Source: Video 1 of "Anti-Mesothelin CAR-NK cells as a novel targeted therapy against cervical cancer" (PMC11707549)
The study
The authors equip natural killer (NK) cells, including the NK-92 line, with a chimeric antigen receptor (CAR) against the surface protein Mesothelin, and test them on human cervical cancer cell lines in flat and spheroid cultures.

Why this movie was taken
It appears to belong to the live-imaging assays in which adherent SiHa cells expressing mCherry (red) are cultured with effector NK-92 cells at a 1:1 ratio. The paper describes the effectors as green; modified NK-92 cells carry eGFP, unmodified ones do not. The file does not say whether the effectors here are unmodified, carry a truncated control CAR or carry the anti-Mesothelin CAR, and SiHa is inferred from the matching figure. Single panel, phase contrast with red and green overlay, probably on an Incucyte. The printed clock runs from 0 to 2 days; frames about 2 h apart. Field 1.75 x 1.29 mm; scale bar 400 µm.

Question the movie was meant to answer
How do the number, shape and contacts of the cancer cells and effector cells change, if at all, during co-culture?

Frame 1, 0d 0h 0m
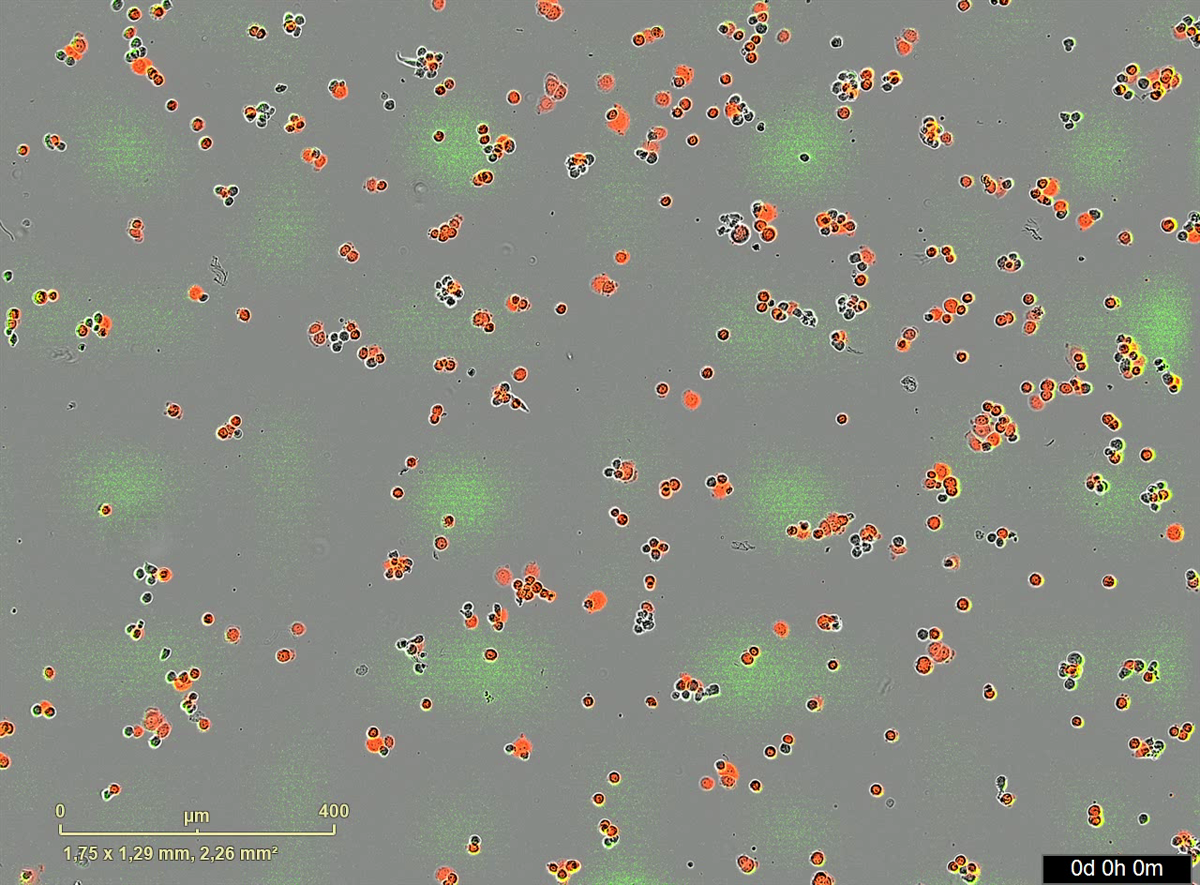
Two human cell populations share this dish: mCherry-expressing cervical cancer cells, probably SiHa, and NK-92 killer cells added one to one. SiHa are epithelial carcinoma cells that normally attach, flatten and divide into islands, whereas NK-92 cells stay round, crawl and clump with each other. From other work, an NK cell that recognises a target builds an immune synapse and releases perforin and granzymes, which drive the target into death. NK-92 cells can do this through native receptors; an anti-Mesothelin CAR adds a trigger by coupling Mesothelin binding to activating signals. The experiment tests whether the cancer cells expand or are lost. The effectors here show no eGFP of their own, whereas a companion recording of the same study, with similar background and target density, shows many eGFP-bright effectors from its first frame. These are therefore most likely unmodified NK-92, with only native receptors to trigger them, although weak eGFP cannot be excluded.

At the start, the cancer cells are sparse and mostly compact and round, with only a few paler, flatter ones, so they have probably not finished spreading, although early damage could also round them. Small mCherry-negative round cells, presumably NK-92, sit singly or in clumps of a few, many already touching cancer cells. One frame cannot separate synapses from cells that settled together. The repeating diffuse green patches are background, so mCherry loss and cell shape are the readouts to follow.

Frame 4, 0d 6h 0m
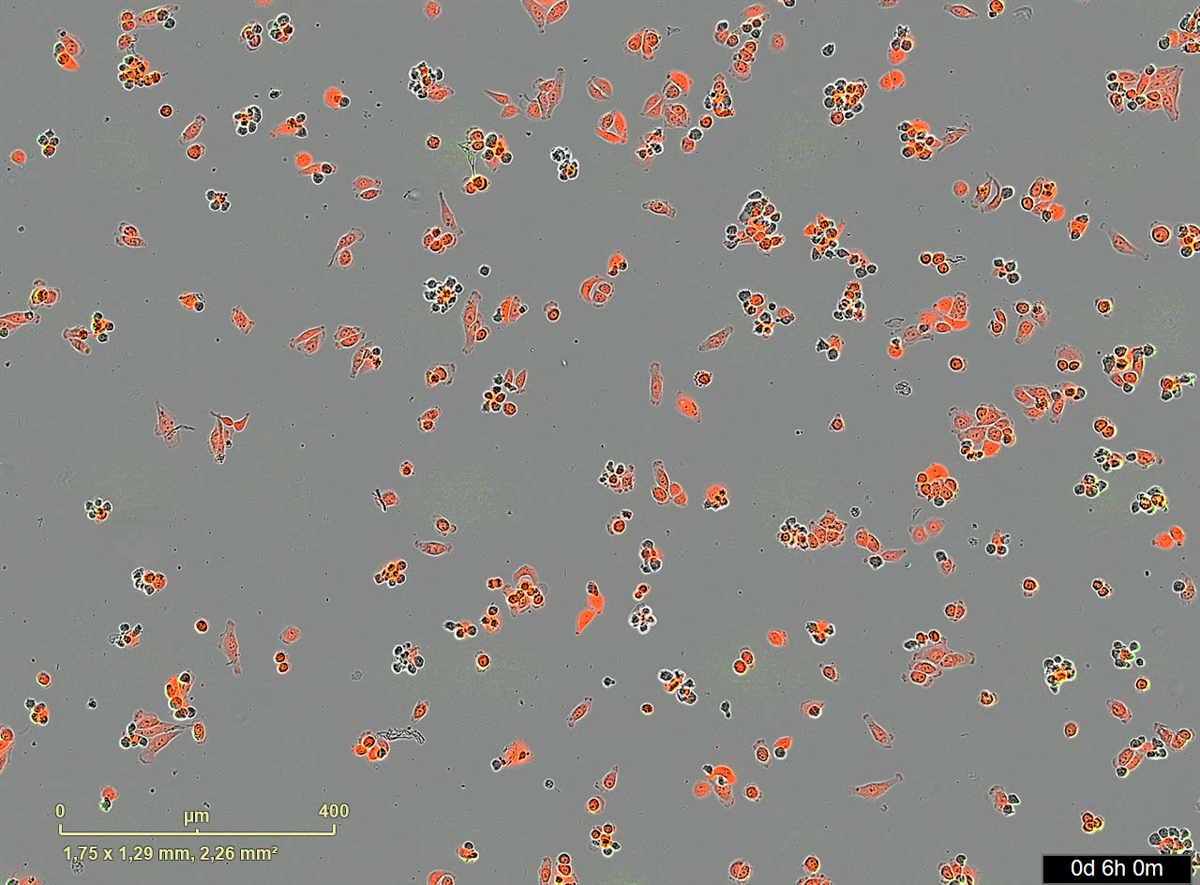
The cancer cells are attaching and spreading, which supports incomplete spreading as the main reason they looked round at the start. A few begin flattening by 2 h, and by 4 to 6 h many are spindle-shaped or polygonal, with visible nuclei and small islands where neighbours touch. Integrins probably grip proteins on the plastic while actin-driven protrusions push the edges outward. Their mCherry looks paler because the same cytoplasm is now thinner, so this is not evidence of death.

The presumed NK-92 cells stay round and gather into tighter rosettes, some around mCherry-positive cells. They probably crawl, meet and hold on through adhesion molecules such as LFA-1 and ICAM-1, as other work suggests. Cancer cells inside these clusters often remain compact, perhaps because of attack, crowding or slow attachment, yet some touched cells spread too. No widespread mCherry loss is visible, so contact has not yet meant broad killing.

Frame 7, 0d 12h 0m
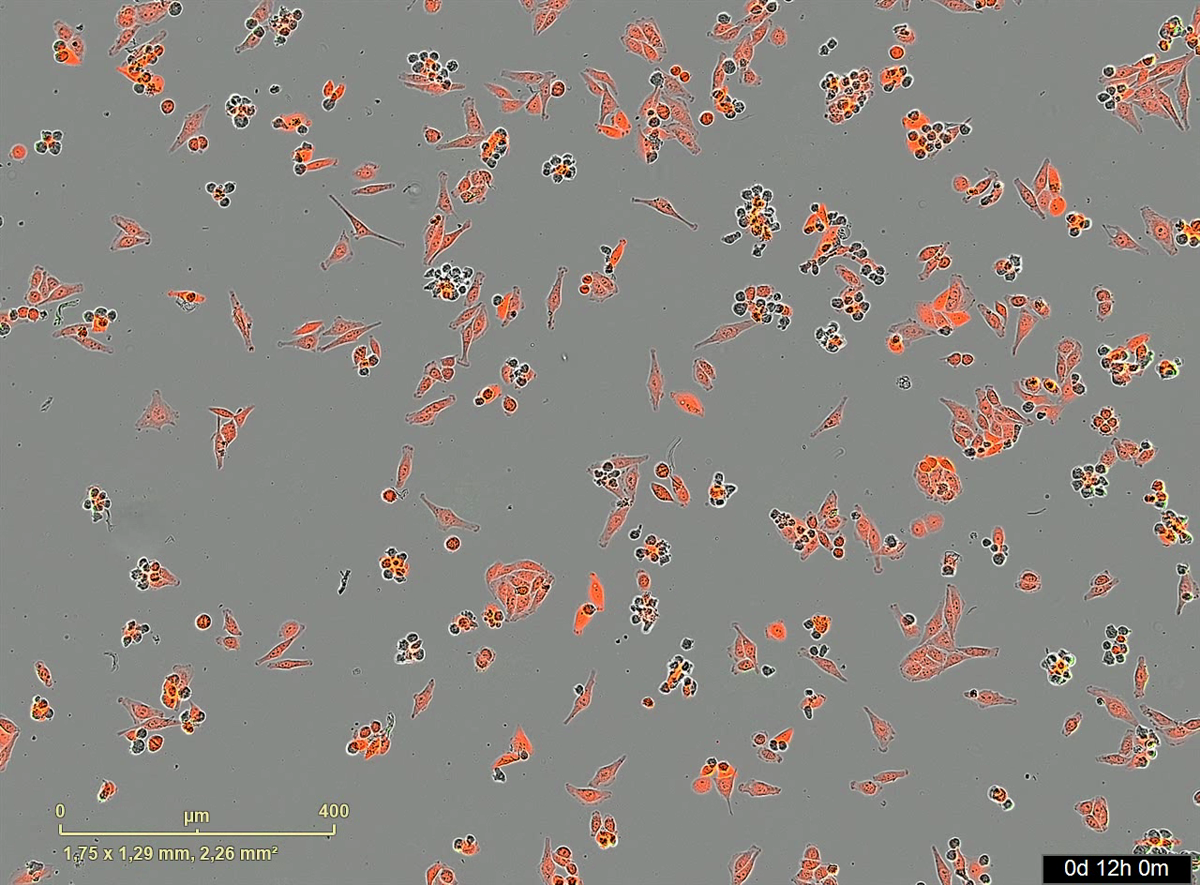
The cancer cells complete their attachment and begin knitting into epithelial islands, so over these six hours growth is more evident than loss. Many compact cells flatten into spindles and polygons. By 10 h one tight mCherry-positive cluster has opened into a pavement-like island with close borders, probably as spreading edges meet and cadherin junctions hold neighbours together. That shows some compact cells in clusters were slow to spread, not dying, which weakens attack as a general explanation for their shape.

Division is probably starting too: one isolated spindle cell at 10 h is replaced at 12 h by two small, rounded mCherry-positive cells side by side, as expected of new daughters, although a neighbour moving in between frames is possible.

The presumed NK-92 rosettes persist and some enlarge, either by recruitment or division. Several abut cancer cells that keep spreading and retain mCherry, so prolonged contact has not yet produced widespread killing. Cancer cells that remain compact inside rosettes could still be individual targets.

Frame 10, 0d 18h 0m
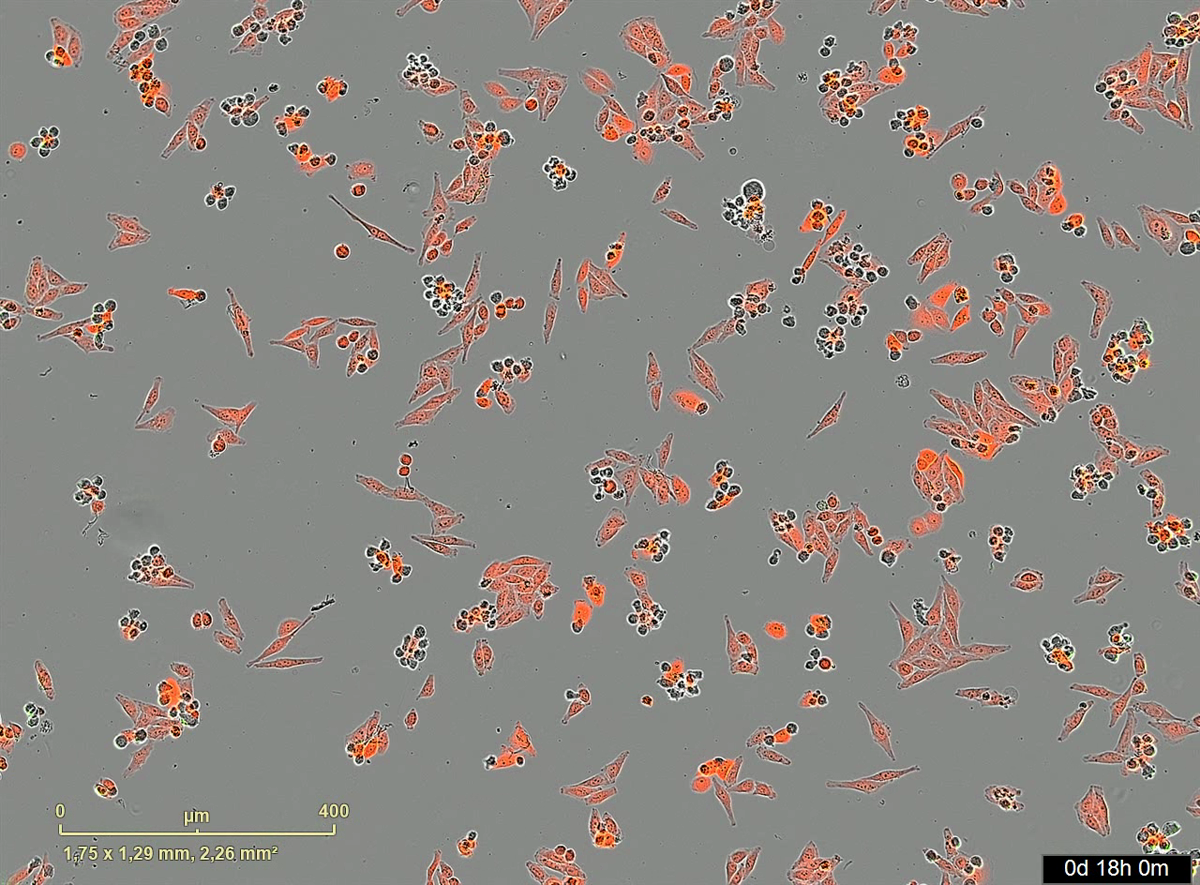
The cancer cells are now clearly proliferating while the effectors remain in contact with them. Several isolated cells complete a division: one spindle rounds up by 14 h, gives two small mCherry-positive daughters by 16 h, and both are elongated again by 18 h. Rounding probably reflects loosened adhesions and cortical actomyosin tension that make room for the mitotic spindle; respreading restores grip. The rounded pair seen at 12 h also flattens, supporting the earlier suspicion of division.

A tight ball of cancer cells starts to open into an island, and bright, elongated cells appear beside an effector cluster by 18 h, so compactness near NK-92 cells is again often reversible.

At one presumed NK-92 rosette, however, a cancer cell appears to lyse. A granular mCherry-positive body at its edge at 16 h has lost essentially all its mCherry by 18 h, leaving dark debris and a thin-walled empty blister, as expected when the membrane fails and cytoplasm leaks out. An unusually large mCherry-negative cell, about 30 µm across, stands at the same rosette from 14 to 18 h and lengthens somewhat; a similar cell was there at 8 h, so it is not simply a freshly swelling victim, and its identity is unknown. Most rosettes do not clear their cancer cells, so killing is local and outpaced by growth.

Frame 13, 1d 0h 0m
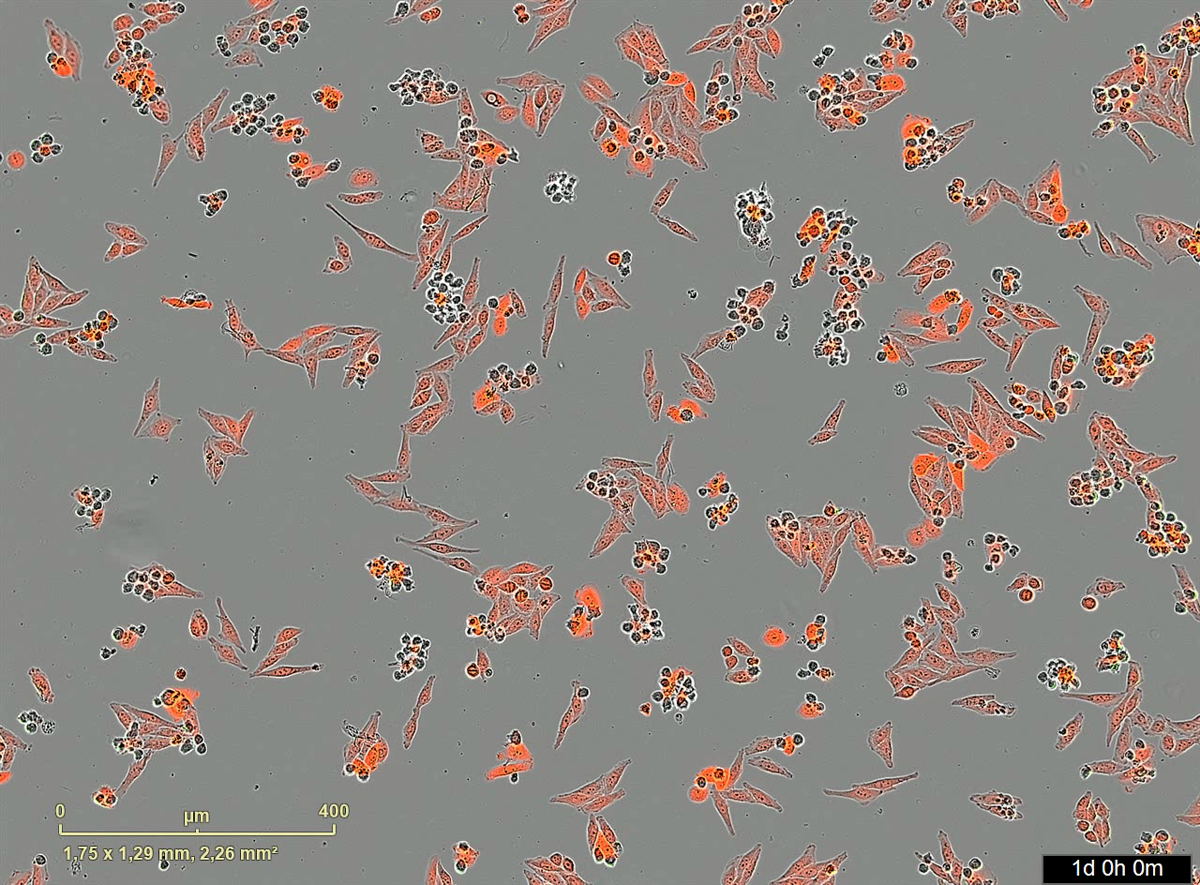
The cancer cells continue to cycle and respread, and one isolated cell gives the clearest evidence yet of mitosis. It is a spindle at 18 h and a sphere by 20 h, with a dark bar across its middle that is probably the aligned chromosomes. Two attached daughters follow by 22 h and both are elongated at 24 h. With no effector touching it, this rounding was division, not attack, and islands elsewhere keep their spread shape and mCherry.

The presumed NK-92 cells gather more closely, and neighbouring rosettes link into a chain, probably through crawling and mutual adhesion. The lysed cell's debris and empty blister stay stuck to their rosette without regaining mCherry, which supports permanent membrane failure. The large mCherry-negative cell stands at that rosette's upper edge at 20 h and is out of sight at 22 h, but one of similar size sits at the lower edge at 24 h, so the cluster may simply have rearranged and its disappearance is not evidence of lysis.

The bright elongated cells beside an effector cluster shorten and become more surrounded by 24 h, one of them turning granular, so their earlier spreading did not last. They may be under attack, but they retain mCherry, so death is unproven.

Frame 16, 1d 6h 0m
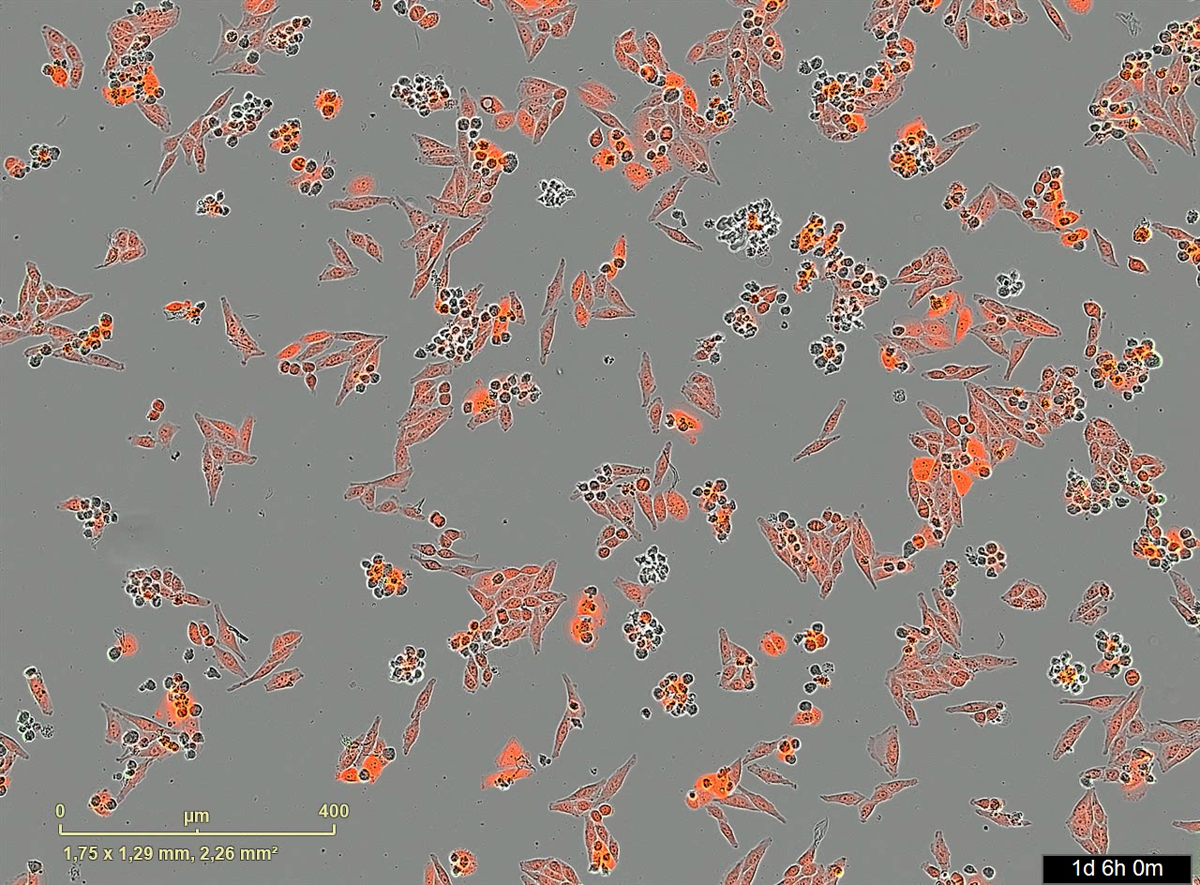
The cancer cells are still dividing faster than the effectors remove them. One isolated spindle becomes two small rounded mCherry-positive cells by 26 h, and both spread by 28 h and lengthen by 30 h. Several smooth spheres with a dark central bar, probably aligned chromosomes, sit in or beside islands at 30 h, some close to presumed NK-92 cells. Daughters stay near their siblings, so islands thicken and neighbouring ones begin to join.

The effectors now provide a better candidate attack. A spindle cell with a granular mCherry-positive body at one end stays extended through 28 h, then is replaced by a compact, granular mCherry-positive mass among effectors at 30 h. That irregular look fits apoptotic contraction better than mitotic rounding, but mCherry persists and death is unconfirmed.

One presumed NK-92 rosette grows and loosens around an mCherry-positive core, through recruitment, division or both. At its lower edge the large mCherry-negative cell of 24 h is replaced at 26 h by a clear vesicle with a dark crescent of contents, and this is gone by 28 h, so that cell probably lost membrane integrity. Two fainter empty blisters beneath it, one left by the earlier lysis, remain through 30 h, and new clear swellings form on another side of the rosette, suggesting that more cells there are failing, although whether they are targets or effectors is unknown.

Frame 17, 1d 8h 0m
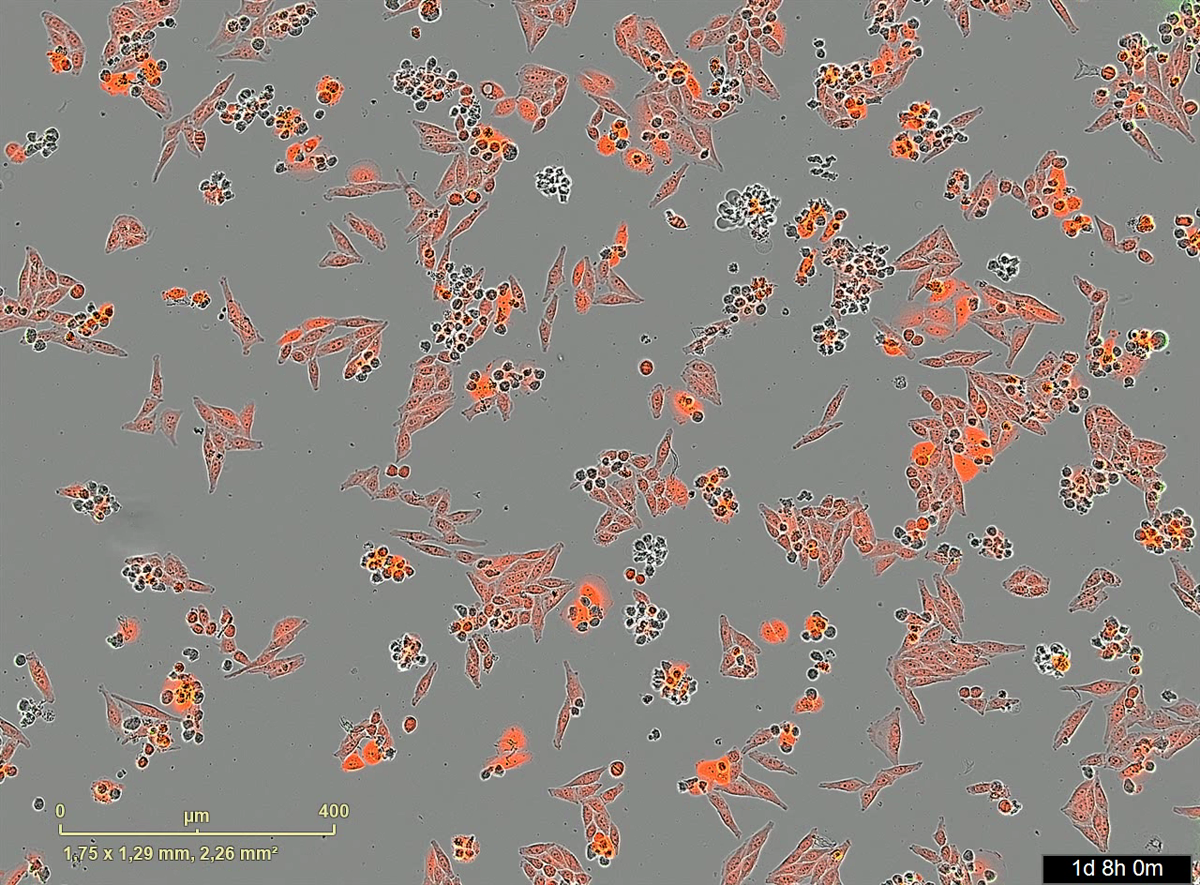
The cancer cells keep dividing, even beside effector rosettes. A polygonal cell wedged between two mCherry-poor rosettes is replaced by two small, round mCherry-positive cells, probably daughters, so nearby effectors did not prevent this apparent division. A separate spindle rounds into a sphere with a dark central bar, probably aligned chromosomes. In a nearby island, a similarly barred sphere gives way to small adjoining cells, as expected when daughters reattach and settle among their neighbours.

The presumed NK-92 cells hold their contacts, with mixed outcomes. Two cancer cells side by side against a rosette, smooth and tapered two hours earlier though already shortened, collapse into a group of granular, bubbled mCherry-positive bodies. That blebbed look fits apoptosis better than mitosis, although they keep most of their mCherry. The blistered rosette also swells several clear blisters along one side, so more cells there are probably losing membrane integrity. Yet round cells shift along one elongated pair that stays spread, and two bright cells carrying effectors now share a broad, flat mCherry-positive margin. Perhaps recognition is weak, or inhibitory signals from those targets restrain granule release.

Most mCherry-rich cores within rosettes persist, so loss is still local and proliferation is winning.

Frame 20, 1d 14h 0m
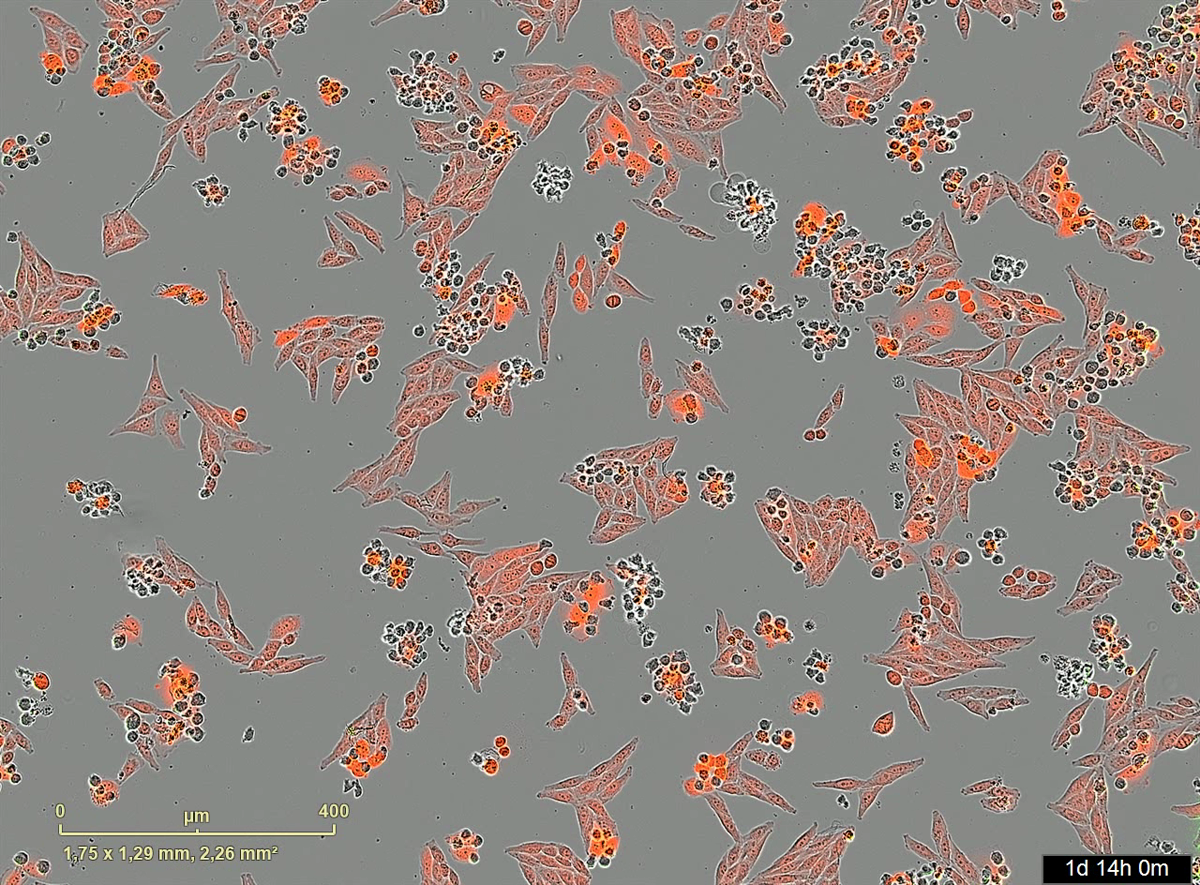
The cancer cells still outgrow the losses, as islands thicken and merge, but local attack looks more convincing. One isolated spindle becomes a sphere with a dark bar at 1d 12h and two daughters by 1d 14h. Another divides by 1d 10h beside presumed NK-92 cells, and its daughters elongate despite continuing contact, so touch alone does not stop the cycle.

One rosette now gives strong evidence of target death. Its bright mCherry core, stable through 1d 8h, is gone at 1d 10h, yet a crumpled, mCherry-free cell stays stuck to the effectors until 1d 14h. Leakage through a failed membrane explains this better than a detached core.

Elsewhere, effectors reach a flat, bright cancer cell by 1d 12h; by 1d 14h its broad margin is gone and compact mCherry-positive bodies sit within a rosette. This fits adhesion loss and apoptotic contraction, though gathering of living cells is possible. The bright pair near another effector also contracts.

Two rosettes join around the earlier daughters, whose fate is hidden. Large clear blisters at another rosette, fewer and bigger by 1d 14h, probably mark membrane failure in cells of unknown identity.

